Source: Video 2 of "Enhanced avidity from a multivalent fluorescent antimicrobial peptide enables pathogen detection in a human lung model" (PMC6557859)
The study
The authors make a three-branched version of a fluorescent antimicrobial peptide, NBD-UBIdend, and test whether it can be used with a fibre-based microscope (optical endomicroscopy) to look for bacteria deep in the lung. One test uses whole sheep lungs, removed from the animal, ventilated and kept at 37 °C.

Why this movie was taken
The frames are labelled "NBD-UBIdend, Control". This is most likely a control lung segment given PBS instead of bacteria, then, more than 1 hour later, the probe (2 µM), delivered through a bronchoscope. The paper does not describe this video individually, so the match to the sheep model is inferred from the label and text. A thin fibre passed into the distal, alveolar lung records a single green channel (488 nm excitation). NBD is designed to be dim in water and brighter in hydrophobic surroundings such as membranes. The paper also notes green elastin autofluorescence in human lung tissue. Single panel; scale bar 50 µm; frame interval not stated.

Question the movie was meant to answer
What green signal, and in what pattern, is seen in a distal lung segment given the probe but no added bacteria?

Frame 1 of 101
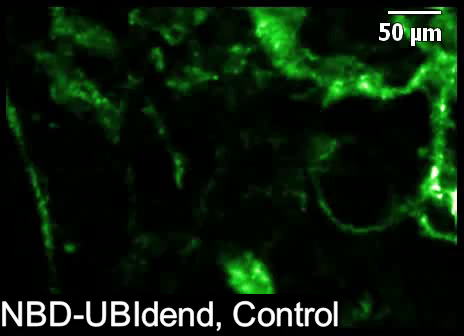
This is probably the gas-exchange region of a ventilated sheep lung, where air sacs share thin septa made of flat epithelium, capillaries and an elastin and collagen scaffold. The elastin stretches as the lung fills and recoils as it empties. With no bacteria added, the experiment asks what the lung itself contributes to the signal. NBD-UBIdend is built to stay dim in water and brighten when its NBD enters a hydrophobic setting such as a bacterial membrane, so any probe left in airway fluid should add little.

The signal here follows tissue architecture. One thin septum or elastic fibre curves around a dark airspace roughly 90 µm across, a plausible size for an alveolus, and joins a thicker, brighter meeting point of walls. Another strand runs long and nearly straight, as a fibre under tension would. Elastin autofluorescence is the likeliest main source: in human lung imaged this way at 488 nm, elastin and collagen shine while airspace stays black (PMC5755507). A single channel still cannot exclude probe bound to host membranes or surfactant lipid, and autofluorescence varies between species. The broader granular patches could be septa seen face-on, or cells such as alveolar macrophages. Strongly autofluorescent macrophages are known mainly from smokers (PMC10542996), so in a sheep that identity is a guess. The airspaces are largely dark, without the dense scatter of bright points that labelled bacteria might give; a few isolated spots remain unidentified.

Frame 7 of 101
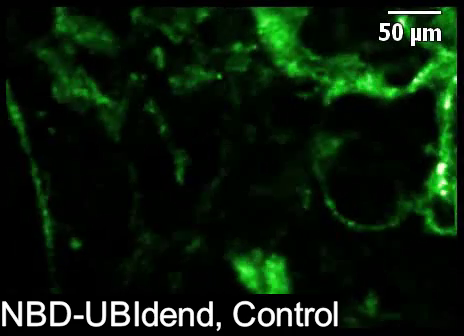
The lung tissue is deforming slightly, almost still until frame 4 and then moving in the last few frames. The septum around the alveolus-sized airspace shifts unevenly, by roughly 3–8 µm from its upper junction to the base of its arc, while the long straight strand on the far side moves only a few micrometres. Unequal displacement means the tissue is being strained, or is sliding unevenly against the fibre tip, rather than simply being carried across the view. Ventilation or a small fibre movement could each do this. The curved septum keeps its arc and its junction with the thicker wall, as expected of a connected, elastic scaffold.

The bright granular patch appears to widen and a dark cleft opens through it. Its lower part lies behind the movie's label, so some of the widening is only more of it coming into view as it drifts; the cleft suggests folded septa or clustered cells separating or meeting the focal plane at a new angle. A faint strand nearby fades, probably by leaving focus. The isolated round spot travels about 7 µm in the same direction as neighbouring tissue, which suggests it is attached, perhaps a resident cell. No bacteria-like scatter appears in the airspaces.

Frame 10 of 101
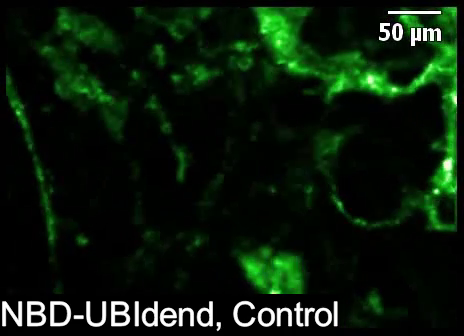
The lung tissue keeps drifting by a few micrometres, gradually and in one direction, and still deforms unevenly. The isolated spot travels about 7 µm, the long strand shifts only slightly, and the thick septum above the alveolus-sized airspace barely moves while the wall junction below rises toward it. The wall network remains connected, so this is probably mild passive strain from ventilation or fibre contact.

The granular patch keeps widening, but its dark cleft partly fills in. Filling in speaks against folds simply being pulled apart and favours tissue tilting or sliding into the imaged layer; the widening itself is weak evidence, because the patch is still partly hidden by the movie's label. Nearby, a filled profile resolves into a ring roughly 15 µm across, possibly a rounded cell with a dark nucleus, such as a macrophage, or a capillary cut across.

The curved septum looks more beaded, but its bright points change between frames and stay on the wall, so they probably reflect uneven sampling by the fibre's cores rather than bacteria. The airspace itself remains dark.

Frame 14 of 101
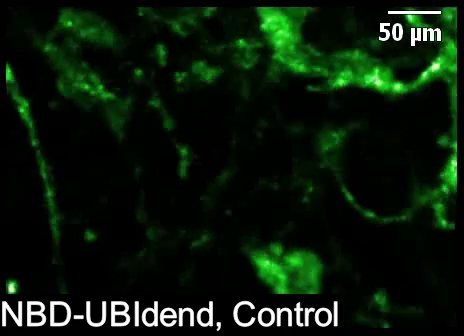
The lung tissue keeps deforming passively, and the drift now reads more clearly as shear. The lower tissue slides in one direction, slowly at first and then in a quick step at the end: the bright granular patch and the lower arc of the curved septum move about 10–12 µm and the isolated spot about 9 µm, while the septum's upper shoulder and the long strand move only about 5 µm. The arc's free limb straightens and slants without breaking, as a thin elastic wall would if pulled from its lower attachment. Ventilation or drag against the fibre tip could each do this. The brightest wall, on the far side of the airspace, is sliding out of the field, so the scene is losing signal without any loss of probe.

A compact bright body, roughly 10 µm across, comes in at the trailing edge beside the long strand. It is far larger than a bacterium, so it is probably a cell such as a macrophage, or a wall fragment; autofluorescence and probe uptake are both possible. The ring noted earlier has blurred, leaving its identity weaker. The septum's beads still shift along the wall, and the alveolus-sized airspace stays dark.

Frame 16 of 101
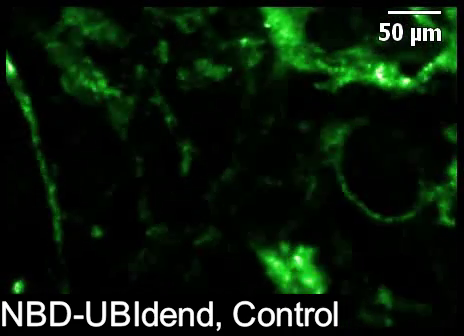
The lung tissue is still being carried along passively, and the thick upper wall now moves more nearly with the rest. Its parts advance about 4–6 µm, against about 6–7 µm for the isolated spot and the compact body beside the long strand. My earlier shear reading therefore holds less well here, although the long strand still lags at about 2–3 µm, perhaps because it is anchored differently or lies at another depth.

The alveolus-sized airspace regains a rounder outline as the septal limb that had straightened bows again, while the base of the arc hardly moves. Elastic recoil as the upper attachment catches up would explain this, as would a small change in focal plane.

The bright patch turns from smooth lobes to coarse grains within a single frame, too abruptly for cell remodelling, so a new layer has probably come into focus. A wall spur briefly appears as a detached point and then rejoins, so that dot was tissue. Flicker alone cannot separate the two, because labelled bacteria on human lung tissue also twinkle (PMC5755507); a dot's link to a wall is the better guide. The airspace stays dark.

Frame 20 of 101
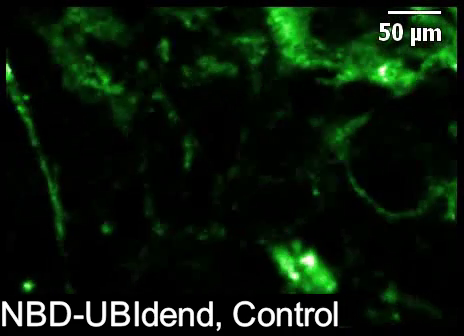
The lung tissue settles back into shear. The isolated spot, the compact body beside the long strand, the bright patch and the base of the curved septum each slide about 9 µm in small, steady steps. The thick upper wall moves only about 3–4 µm and the long strand less than about 3 µm. The wall's catching up at frame 16 therefore now looks brief, and so does the rounder airspace: the septal limb slants again within one frame, and its shoulder resolves into an oblique band, consistent with renewed tension or a slight tilt of the tissue. The thick, bright wall on the airspace's far side has now almost wholly left the field, carried out by the drift.

Within the patch, a very bright core about 12 µm across appears in one step, then persists and travels with its surroundings. It is probably a macrophage-sized cell or a dense wall junction brought into focus; probe accumulation is possible. A small point beside the septum flickers at the end of a faint strand and moves with it, suggesting tissue rather than a free bacterium. The alveolus-sized airspace remains dark.

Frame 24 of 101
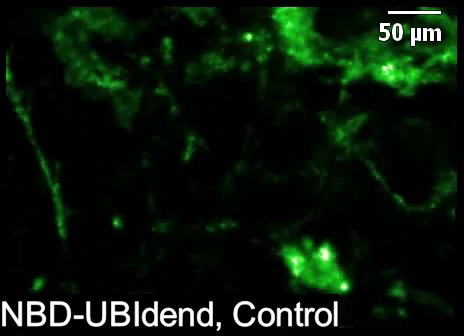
The lung tissue keeps shearing, and the thin alveolar septum bears the strain. Its upper junction moves only about 2–3 µm, while the lowest part of its arc shifts roughly 20 µm, more than the isolated spot or compact body (each about 10–12 µm). The bowed limb straightens mostly by frame 22 and stays slanted. Pulling on an elastic wall would do this, but part of the apparent shift may come from tilt bringing a different section of the wall into focus. A faint strand now links the junction to the thick wall above, probably a neighbouring septum tilting into view and perhaps what holds the junction back.

The granular patch resolves into rounded bright bodies, including a new persistent point at its edge, which favours clustered cells over plain folded wall. The compact body dims and elongates, consistent with leaving focus.

A point about 5–7 µm across brightens near the thick wall over the last frames. It looks large for a single bacterium, but its identity is open. The alveolus-sized airspace stays dark.

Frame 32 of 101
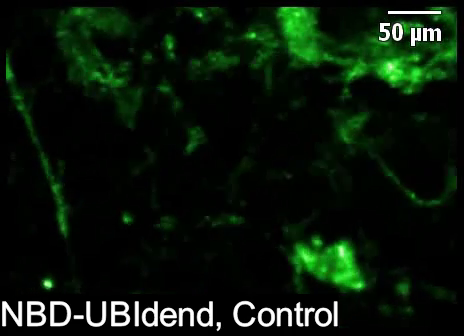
The lung tissue comes almost to rest and then starts to slide again. From about frame 25 to 30 most structures creep by less than about 1 µm per frame; over the last two or three frames the passive shear resumes, and the bright patch covers about half of its distance there. Over the whole interval the patch moves about 13–16 µm, the isolated spot and compact body about 9–10 µm, the septum's upper junction about 4 µm and the long strand and thick wall only 2–3 µm. The junction therefore still lags, as it would if the strand to the thick wall helped hold it. The septum is unbroken. A pause followed by renewed sliding would fit ventilation, but also stick and slip against the fibre tip.

The compact body sharpens into a bright round profile about 8–10 µm across, so its earlier elongation was probably defocus; a macrophage-like cell remains plausible. The point near the thick wall dims only modestly, travels about 5 µm with the wall and now shows a fine strand through it, favouring tissue over a bacterium. The patch's core and edge point stay bright and cell-sized. The alveolar airspace remains dark.

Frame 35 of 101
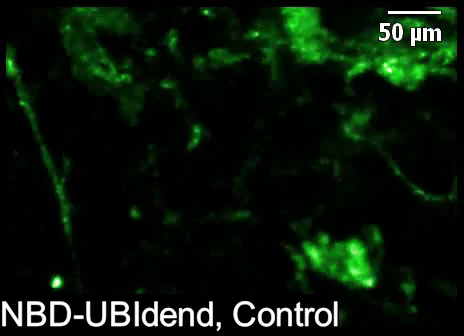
The lung tissue keeps sliding passively, but the alveolar septum now travels more as a unit. Its upper junction moves about 6 µm and the bottom of its arc about 8–10 µm, close to the bright patch, isolated spot and compact body (each about 8–10 µm). The long strand moves only 3–5 µm and the thick wall about 4–5 µm, so most of the shear now probably lies between these and the rest of the tissue, with little added stretch in the septum itself.

The long strand carries a short side branch, already visible earlier and sharper from frame 34. Branching fits an elastic fibre or a septal edge where walls meet. A curved limb emerges beside the patch and encloses a dark gap, so at least part of the patch could be connected wall rather than only clustered cells. It looks like tissue entering focus, not growth. The septum's far limb is leaving the field, and the visible airspace stays dark.

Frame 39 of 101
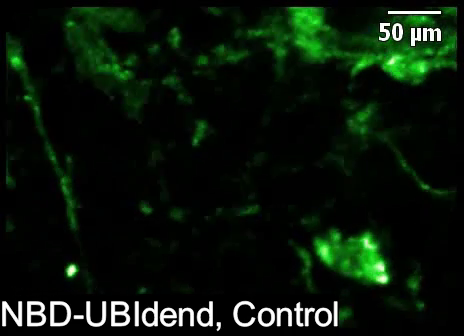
The lung tissue is still sliding passively, but the sharpest mismatch now lies between two neighbours. The compact body moves about 18 µm, mostly after frame 36, while the long strand moves only about 4–6 µm, so the gap between them narrows. They are probably not joined here, and may lie at different depths or on separate walls. A crawling macrophage is unlikely to explain it, because the isolated spot and bright patch drift in broadly the same direction, by about 12 µm each. The septum's junction and arc move 7–9 µm together, so it is carried with little extra stretch.

The curved limb beside the patch detaches, then fades by frame 37–38. I leaned too hard on it as evidence of connected wall: it was probably a separate piece passing through focus. On the patch's trailing side a thin strand persists, set apart from the patch, whose bright cell-sized lobes keep both readings open. A point below the junction lasts one frame, and the visible airspaces stay without bacteria-like scatter.

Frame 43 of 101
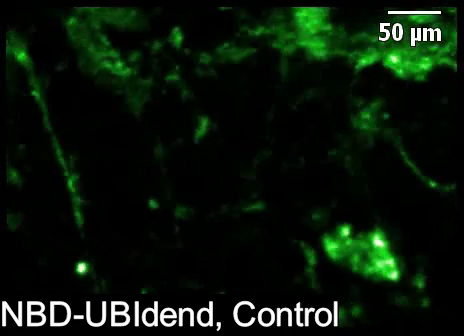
The lung tissue keeps sliding passively in small, even steps, and the lag of the long strand is now smaller. It moves about 6 µm against about 9 µm for the compact body and 8 µm for the isolated spot. The large mismatch seen at frame 39 was therefore temporary, and it is weaker evidence than I suggested that strand and body are unjoined. The thick wall still moves least, about 4 µm, and the septum's junction and arc shift about 5–7 µm without breaking, so modest shear continues.

The bright patch, about 70 µm across, keeps its outline and its lobed rim as it travels 8–12 µm, so it behaves as one cohesive piece of tissue. A rounded knob about 10 µm across on its edge brightens progressively and stays attached. That fits a macrophage-sized cell on a cluster or wall coming into focus; probe uptake remains possible. No bacteria-like scatter develops in the airspaces.

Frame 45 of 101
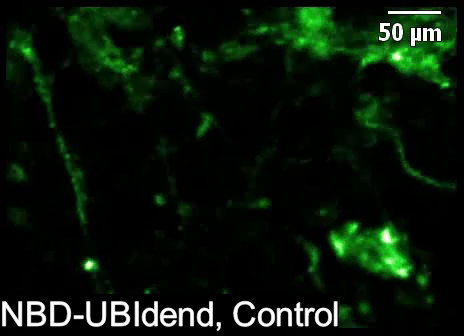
The lung tissue keeps sliding passively, now at nearly twice the pace per frame as in the last interval. The compact body, bright patch and isolated spot each move about 7–9 µm in two even steps, the long strand about 5 µm and the thick wall about 4 µm. All go the same way, which fits ventilation or fibre drift.

The alveolar septum is the exception: its limb hardly follows, steepens and takes a sharper bend. Its upper end now traces as a fine line back to the junction, supporting one continuous wall. A kink suggests local slackening or compression rather than added tension, though a tilted section entering focus would look similar. The thick wall beside it gains an oblique spur at frame 44 that is still there at 45, probably another piece of wall tilting into view.

The patch stays cohesive around a dark gap, but its knob dims and flattens, so the brightening I noted was probably a focus effect, not progressive probe uptake. No bacteria-like scatter appears in the airspaces.

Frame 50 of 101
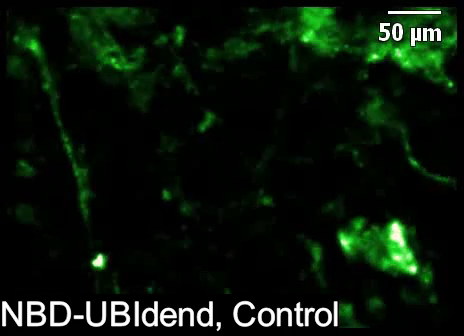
The lung tissue's passive slide slows to roughly 2 µm per frame and becomes more even. The compact body and isolated spot move about 8–9 µm, the patch about 7–8 µm, and the thick wall's tip about 6 µm. The alveolar septum, nearly left behind at frame 45, now follows by about 7 µm while keeping its bend. Its lag was therefore brief, and the persistent bend no longer needs ongoing slackening or compression. The long strand's upper end moves about 8 µm but its lower part only about 3 µm, so it pivots slightly, as a fibre held unevenly along its length might.

The patch's bright core elongates to about 20 µm over several frames as the compact body also brightens, while the septum's link to its junction blurs. Tissue tilting through focus would explain all three; probe accumulation remains possible for the brightening. A fine hooked strand near the septum persists from frame 46, probably another wall edge. No bacteria-like scatter appears in the airspaces.

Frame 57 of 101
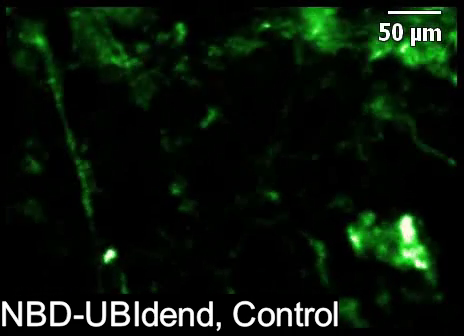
The lung tissue keeps sliding passively at its slow, even pace, still with mild shear. The compact body and bright patch move about 11–12 µm, the isolated structures between them about 5–10 µm, and the septum's junction about 6 µm. The long strand again pivots, its upper end moving about 8 µm and its lower part about 4 µm.

The alveolar septum follows with its bend intact until frame 56, then straightens into a slanted limb and dims within one frame. That could be slack being taken up as the wall is pulled, but the simultaneous dimming makes a shift in focal plane at least as likely.

Two fine strands now appear just below the compact body. They lag behind it, and one lines up with the lower end of the long strand, so they are probably wall or fibre passing beneath it rather than attachments; a free macrophage-like cell remains possible. The patch's core gradually brightens to about 25 µm long while the compact body dims slightly. Opposite trends fit tilt better than general probe accumulation. No bacteria-like scatter appears in the airspaces.

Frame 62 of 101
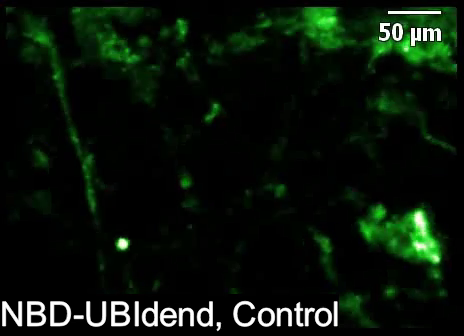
The lung tissue's passive slide speeds up on one side and the shear widens again. The compact body moves about 17 µm and the bright patch about 13 µm, both in steady steps, against about 12 µm for the isolated spot, 6 µm for the septum's junction and only 4–6 µm for the long strand.

The compact body rounds into a profile about 12 µm across and draws away from the long strand, which can now be traced faintly past it into one of the fine strands seen below. Those strands are left behind, so the body is probably not a wall junction. A macrophage-like cell becomes more plausible, although its rounding could be focus.

The alveolar septum regains a sharp bend from about frame 58, one frame after it straightened, so its straightening was a flicker of focus and says little about lasting tension. The patch's core dims and narrows while a rounded body of about 10 µm just below it brightens, again favouring tilt over probe accumulation. No bacteria-like scatter appears in the airspaces.

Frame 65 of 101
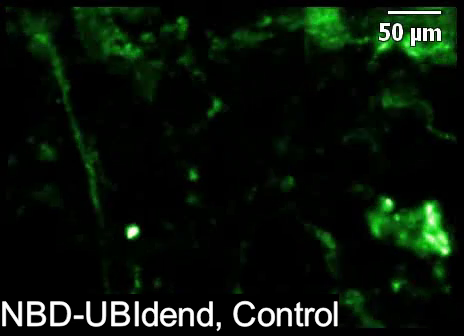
The lung tissue's passive slide continues, with its largest step at the end, and shear now separates the bright patch from a thin neighbouring wall. The patch and compact body each move about 14–15 µm, while the faint strand beside the patch moves only about 5 µm, so the gap widens. The two are probably not firmly joined here. The isolated spot moves about 10 µm; the thick wall and long strand shift about 5 µm or less.

The compact body stays about 12 µm across and bright as it travels, consistent with a macrophage-like cell, though probe uptake remains possible. On the patch's edge, the knob gains an off-centre bright point from frame 63, and another point appears beside it. Both persist and move with the patch, favouring granules or wall detail over free bacteria, although attached bacteria cannot be excluded.

The alveolar septum stays bent and now traces more continuously into the band above, probably through a focus change. The airspaces still lack bacteria-like scatter.

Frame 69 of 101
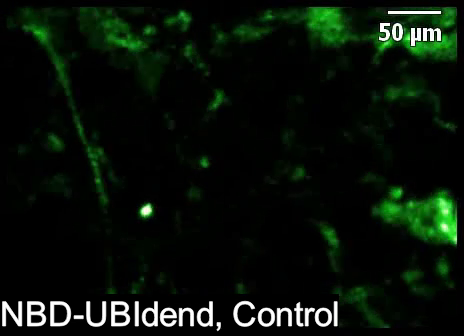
The lung tissue's passive slide is now fastest at the compact body, which covers about 24 µm in four steps, against about 15–16 µm for the bright patch and the isolated spot and 5–10 µm for the septum, long strand and the thin wall beside the patch. The heading has also turned by roughly 15–30° since frame 57, for the body and its neighbours alike, so whatever moves the tissue has changed direction. The body pulls further from the strand, so the two are probably not joined. Everything still drifts broadly together, so differential tissue or fluid drag explains this better than crawling. A macrophage-like cell resting loosely in an airspace would fit, but this is a guess.

The bright point in the patch's knob is gone by frame 66 and the one beside it fades, so my remark that both persist now carries little weight. The patch's core breaks into separate points as a dark gap opens, and a compact spot below it blurs. Together these favour tissue passing through focus over probe loss or free bacteria. The patch begins leaving the field, and the airspaces remain largely dark.

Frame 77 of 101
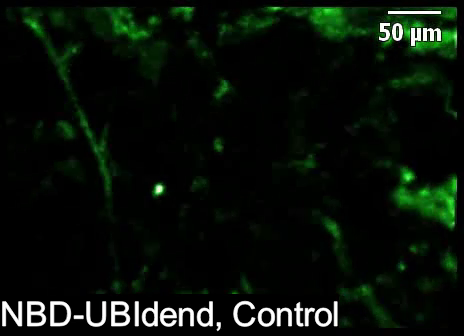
The lung tissue's passive slide has evened out: the compact body, isolated spot and bright patch each move about 18–23 µm. The alveolar septum travels about 13–16 µm, and the thin wall beside the patch, the thick wall and the long strand less than 10 µm. The body is therefore no longer the outlier, which weakens my guess that it rests loosely in an airspace. It stays bright but narrows from about 12 to 9 µm, probably as it moves through focus, so its apparent size is only loose support for a macrophage-like cell.

The long strand resolves a side branch near its upper end from about frame 73, and its lower fork, seen before, sharpens again. Both suit a branching elastic fibre or meeting septa.

Below the patch, an oval body gives way by frame 76 to a doublet with a separate point nearby, about 5–7 µm across, while the patch's knob sharpens. A changed focal layer probably explains these. The fibre's cores could blur a bacterium to nearly this size, so size alone is weaker evidence than I implied, but these few points form no bacteria-like scatter.

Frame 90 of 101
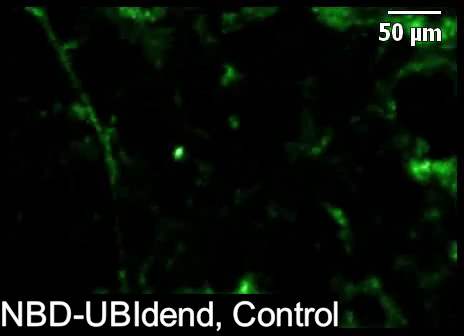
The lung tissue's passive slide continues, but the compact body again outruns its neighbours. It covers about 40 µm, against about 30 µm for the bright patch, 26 µm for the isolated spot and 12–13 µm for the long strand's lower fork and the thin wall beside the patch. My view that it was no longer an outlier was premature. A loosely held macrophage-like cell fits again, though depth-dependent drag would too.

A smaller body on the strand's other side drifts toward it and by frame 90 overlaps it, probably at another depth rather than by attachment. From about frame 81 a further bright body, cell-sized or larger, rides into view from behind the movie's label. At the edge of the field, the alveolar septum's curved band stays visible and a faint limb appears below it, outlining more of a dark airspace.

The patch's knob flares at frame 81 and then dims while its tip brightens, again favouring focus over probe uptake. The doublet below the patch blurs by frame 79 and fades, so it was no lasting bacterial pair, and the airspaces still lack bacteria-like scatter.

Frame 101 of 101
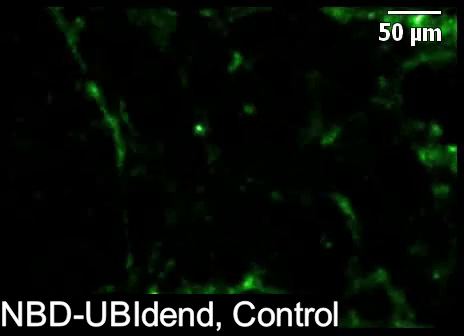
The lung tissue ends the movie still sliding passively and unevenly. The compact body again leads, covering about 30 µm against about 19 µm for the isolated spot and 12–18 µm for the bright patch and its neighbouring thin wall. At frames 96–97 it dims sharply, then returns as a smaller bright point, about 7 µm across, so it is probably leaving focus and its size gives only weak support for a macrophage. The smaller body moves fully onto the long strand, by about 24 µm, and reads as a bead there; overlap at different depths remains likelier than attachment.

The patch's core dims by frame 94 as an oval body sharpens below it, again favouring focus over probe loss. A few-micrometre point beside the thin wall appears at frame 95, shifts slightly backward and then stays put while the tissue drifts on, so it may be debris, a bacterium in fluid or fixed background.

Overall, the signal stays mostly in walls, fibres and cell-sized bodies, without bacteria-like scatter. One channel cannot separate autofluorescence from host-bound probe.

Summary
The distal lung is a foam of air sacs separated by thin septa, held by an elastic scaffold that transmits force between neighbouring walls. In frame 1 a thin septum curves around an alveolus-sized airspace, beside thicker walls and a long, straight strand. Throughout the movie this tissue slides passively and unevenly without reversing, but not uniformly: it nearly stops at frames 1–4 and 25–30, slows again around 48–54, and turns its heading by roughly 25–50° after about frame 57. From frame 20 to 101 a compact, cell-sized body travels about 220 µm, a smaller isolated spot about 175 µm and the long, branched strand only about 90 µm. The curved septum straightens by frame 24, takes a sharp bend by frame 45 that it keeps except for a flicker at frame 57, and stays unbroken while visible. A lobed bright patch moves as one cohesive piece before beginning to leave the field around frame 67. The mean signal falls to about a quarter as the brightest walls and then the patch leave the view, so this fall is not evidence of probe loss. Most other brightness changes coincide with tissue passing through focus. The frame interval is not stated, so speeds are unknown; ventilation or fibre drag could drive the movement.

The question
Without added bacteria, the signal lies mainly in septa, branching strands and thick walls (frames 1, 20, 62), plus a bright patch and isolated cell-sized bodies (frames 43, 62). Airspaces stay largely dark through frame 101. Isolated round points number about 6–13 per frame, against about 53–85 counted the same way in the paper's recording of dye-labelled bacteria, and about 11–22 in its recording of this probe with bacteria, where crowding makes the count less certain. In human lung tissue, controls given only PBS likewise showed elastin and collagen strands without punctate dots, whereas labelled bacteria twinkled (PMC5755507). The movie therefore answers the pattern question fairly clearly but the source only partly. Elastin autofluorescence probably explains much of the wall signal, but one channel, with no pre-probe recording, cannot separate it from probe bound to host membranes or surfactant. A few isolated points remain unidentified, so sparse bacteria cannot be excluded, nor can this movie alone show how well the probe detects bacteria.

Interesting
1. The compact body, about 7–12 µm across as focus changes, approaches the long strand by frame 39 and lies beyond its line by frame 62, outrunning it over most of the movie. It could be an alveolar macrophage loosely held in an airspace or fluid. Strongly autofluorescent macrophages are known mainly from smokers (PMC10542996), so in a sheep probe uptake is a real alternative. I am moderately confident it is not joined to the strand, less so of its identity. A macrophage label in a second channel, with and without probe, would test this.

2. The drift pauses and turns but never clearly reverses, although breathing should move tissue back and forth. The movie may cover part of one breath, or the lung may be creeping past the fibre in stick-and-slip steps. I am confident of the drift, not its cause. Timed recordings during a breath-hold and at several tidal volumes would separate these.

3. A few-micrometre point near a thin wall appears at frame 95 and then stays put while the tissue drifts on. It could be debris, a resident bacterium in fluid or fixed background. Confidence is low. Moving the fibre would reveal fixed background; culture and a second bacterial stain would test for bacteria.

